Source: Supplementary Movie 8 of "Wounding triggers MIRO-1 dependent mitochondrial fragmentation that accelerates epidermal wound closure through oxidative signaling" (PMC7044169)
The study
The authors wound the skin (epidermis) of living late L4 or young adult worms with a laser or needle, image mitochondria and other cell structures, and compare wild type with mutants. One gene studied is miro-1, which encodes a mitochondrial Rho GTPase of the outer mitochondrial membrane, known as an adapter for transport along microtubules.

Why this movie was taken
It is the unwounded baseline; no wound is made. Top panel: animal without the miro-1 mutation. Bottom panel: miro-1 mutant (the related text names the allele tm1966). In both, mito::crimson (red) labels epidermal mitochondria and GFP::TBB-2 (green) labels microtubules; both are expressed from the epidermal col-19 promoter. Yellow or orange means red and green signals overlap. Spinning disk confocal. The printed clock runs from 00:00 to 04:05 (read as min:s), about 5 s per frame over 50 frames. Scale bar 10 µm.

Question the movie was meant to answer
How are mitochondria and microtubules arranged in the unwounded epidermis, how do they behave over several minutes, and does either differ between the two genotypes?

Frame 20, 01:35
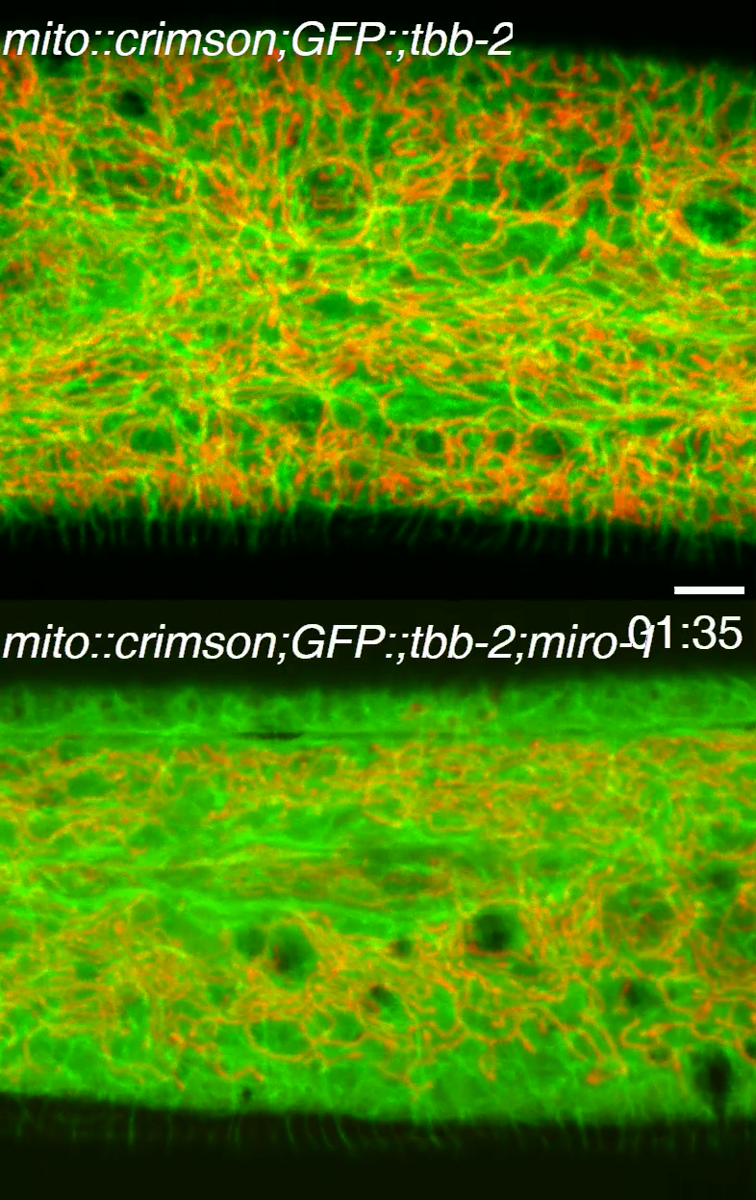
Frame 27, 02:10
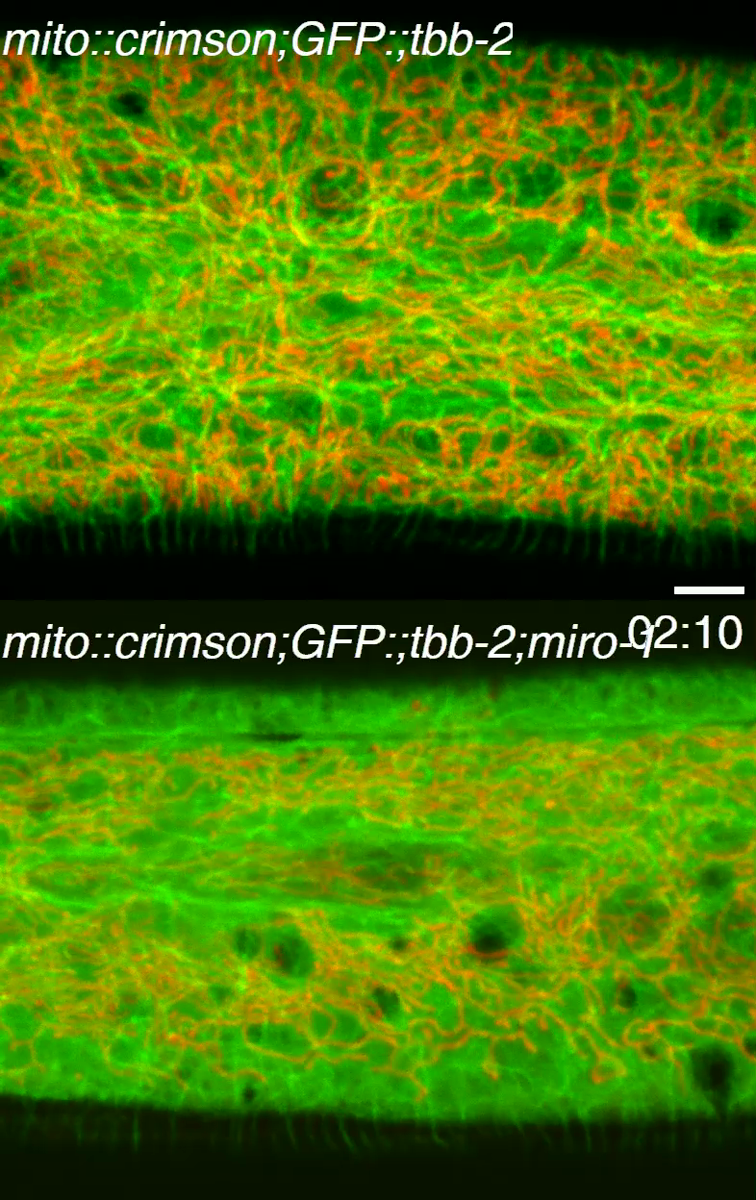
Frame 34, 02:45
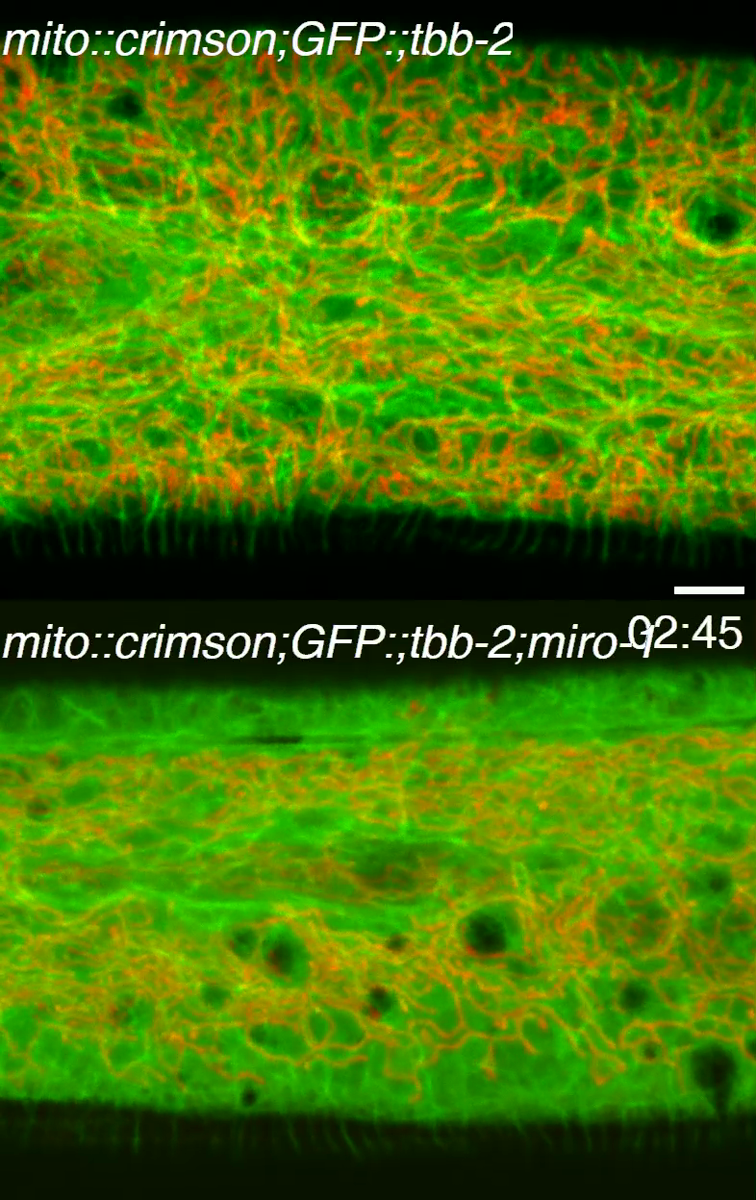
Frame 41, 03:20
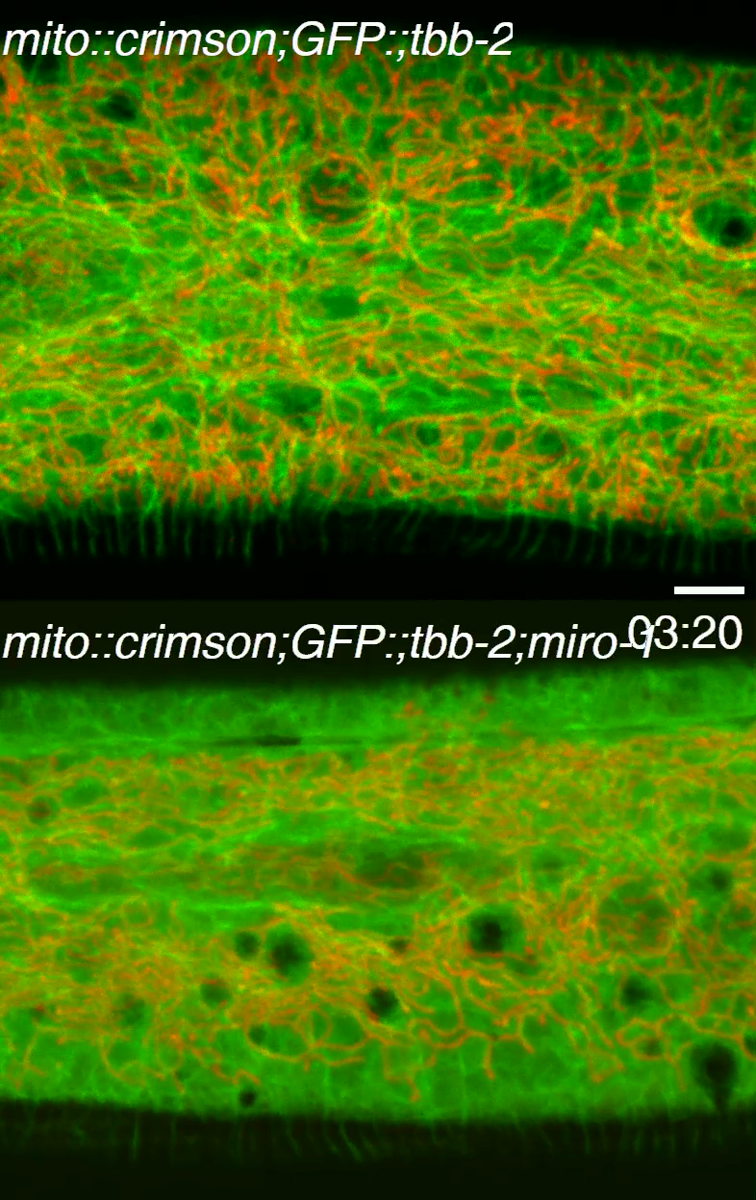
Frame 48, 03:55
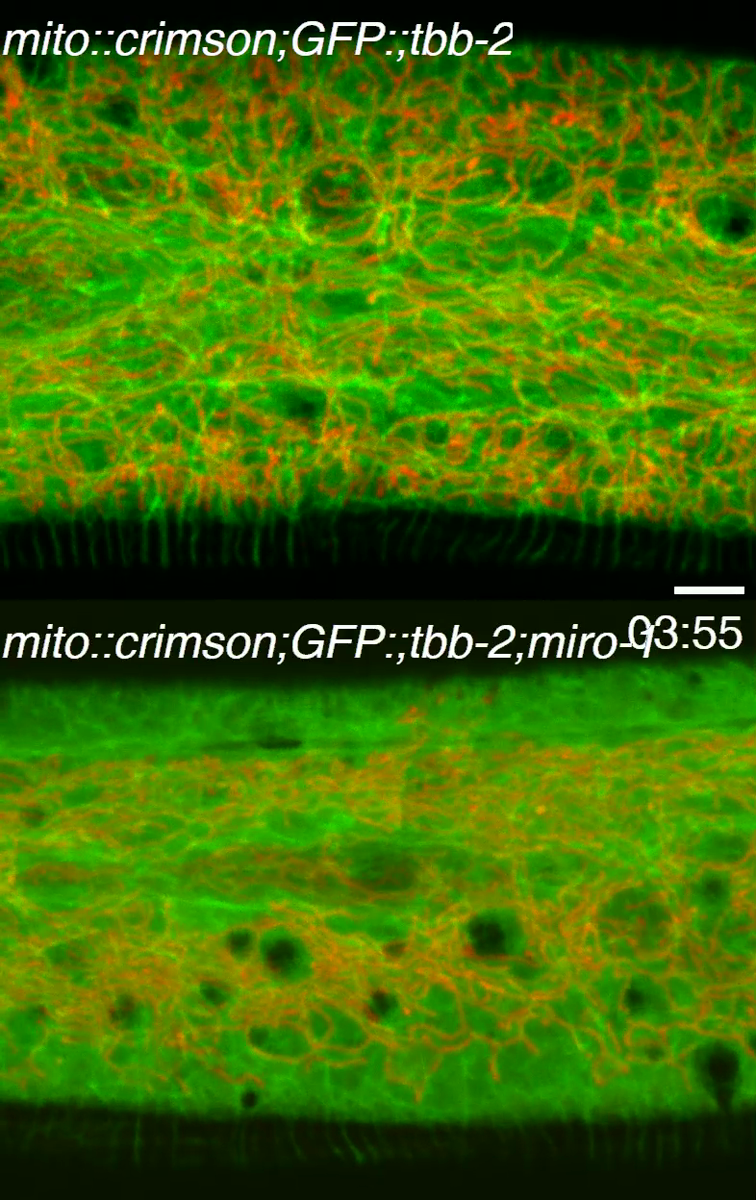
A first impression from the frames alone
A small mitochondrion runs fast without MIRO-1, seems to merge with a tubule tip, and is free again about 40 s later. Seen: a small isolated mitochondrion hovers, covers about 2.4 µm in one 5 s interval (02:30-02:35) towards the network and disappears as a tubule tip lengthens into a curl. The curl then retracts, and a similar round mitochondrion lies beside it at 03:15. Inference: a brief MIRO-1-independent motor run followed by transient ('kiss-and-run'-like) fusion. The run is inward. If most residual runs were inward, losing MIRO-1 could bias transport rather than stop it, and mitochondria would pile up centrally. One event cannot show a bias.

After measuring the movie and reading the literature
Small mitochondrion seems to join, then leave, a tubule
In one skin region of one worm lacking the MIRO-1 transport protein, a lone dot-like mitochondrion jumped 2.4 µm in 5 s, disappeared near a tubule tip that then grew and curled, and a matching dot was free at the same place 40 s later, which looks like brief docking (fusion was not tested) and fits already known behaviour.

What cannot be tested comes first. Fusion needs matrix mixing, focus needs z-stacks, and a transport bias needs many runs in several animals. None is available here, and 0 of 5 other movies opened has a long enough unwounded mutant sequence in the frames sampled. What follows is one event in one animal.

Without MIRO-1, epidermal mitochondria gather centrally and leave a bare margin. A single dot-like mitochondrion sits there, free from frame 1, moving by a median of 0.42 µm per 5 s with some larger back-and-forth steps.

The reported sequence is there. Between 02:30 and 02:35 the dot moves 2.42 µm, with drift under about 0.13 µm per frame. At 02:40 it is gone. One frame later a 3.5 µm process has grown from the nearby tip, the only growth of 3 µm or more in 47 intervals of this flank. It becomes a hook that ends in a distinct bead in 4 of 4 frames. At 03:15 the hook end is lost and a free dot lies 0.27 µm from where the first was last seen, with intensity equal after bleaching.

The best reading is that the dot joined the tip and left it (about 75%). The retained bead and matching brightness lean towards docking or partial merging rather than full fusion. Three measurements temper this. Another tip forms a similar hook with no free dot nearby. The dip before the bead stays above background, so the tubule may be continuous. And summed signal drops when the dot vanishes, as a focus excursion would also give. Focus excursion keeps about 15%.

The proposed consequence, that residual runs are inward and so cause central piling-up, is not supported. The fast step is mainly sideways (2.2 against 1.0 µm), an earlier step has a 1.15 µm outward part, and release probably went outward. In Miro-less fibroblasts the preserved drive is anterograde. A motor run fits the speed of 0.48 µm/s, but one interval cannot show it.

The source paper calls the unwounded network relatively stable, reports perinuclear mitochondria, and plots microtubule bundles and mitochondrial length; it does not report this event. Elsewhere about 30% of directed runs survive loss of Miro, MIRO-1 is accessory in worm neurons, and joining then parting within 45 s is common in cultured cells. This is one apparent example of known behaviour in a new tissue and genotype.

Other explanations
1. Dot left and re-entered focus while the tip moved by itself: about 15%. For: single plane near the body edge; return to within 0.27 µm; non-conserved signal at frame 32 to 33; independent hooks occur. Against: no dimming, steady sharpness, coincident 3.5 µm growth, retained bead and coincident hook loss.
2. First dot absorbed for good, a different piece pinched off: about 8%. For: no identity marker. Against: matching intensity and a bead at the end throughout, though small dots look alike.
3. For the fast step alone, passive motion or tether recoil: about 45%. For: one interval, earlier back-and-forth steps of 1.7-2.0 µm. Against: nearly six times the median step; neighbours did not move with it.
4. Drift, splice, bleaching or compression: under 2%.

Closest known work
PMC5793800 (opened, passages): nearest for movement. Miro1/2 double-knockout mouse fibroblasts keep about 30% of microtubule-dependent directed runs (lost in vinblastine), with perinuclear collapse. Same: directed movement without Miro. Differs: cultured cells, many runs of at least 5 µm; anterograde drive is preserved and retrograde TRAK2 transport needs Miro1, which speaks against an inward residual bias.
PMC3359327 (opened, passages): nearest for join-and-part. Fusion then fission is common in HeLa and fibroblasts; one example fuses at 15 s and splits at 60 s. It cites Liu et al. 2009 (EMBO J) for 'kiss-and-run'; my search did not find that paper. Differs: cultured cells not lacking Miro, mixing checked with a photoactivatable marker.
PMC7782850 (opened, abstract passage only): in C. elegans neurons MIRO-1 is accessory and metaxins essential for kinesin-1 transport, so residual movement is expected.
PMC7044169 (source, opened): same movie, event not described.
PMC4801864 (search entry only): microtubules needed for fission, fusion and motility in Dictyostelium.
Left as new: one apparent example in intact worm epidermis of a miro-1 mutant.

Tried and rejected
- Genotype comparison of isolated blobs (a check gave no output): the wild-type network is dense and several long steps (up to 2.75 µm) look like mislinks, which I did not check one by one; no comparison is claimed. A second fast track in the miro-1 panel (frames 44-49) was tubule tips.
- Mass budget: the tip slab gains about 3700 units at frame 33 but the total falls; not used as proof.
- Automatic hook profiles cut across to a neighbouring tubule; replaced by hand lines.
- Outgrowth base rate: 12 of its 28 detections include this dot and tip or fall in other small changes; the first two intervals hold many large detections and were set aside.  The detector also flags dot jumps, so only the 3 µm class is used.
- Microtubule track: a bright green spot lies near (57, 1065), close to the dot in frames 32 and 40; no single track is resolved.
- Dendra2 mixing in Movie 6: three pre-wound frames, converted patches inside the dense network.

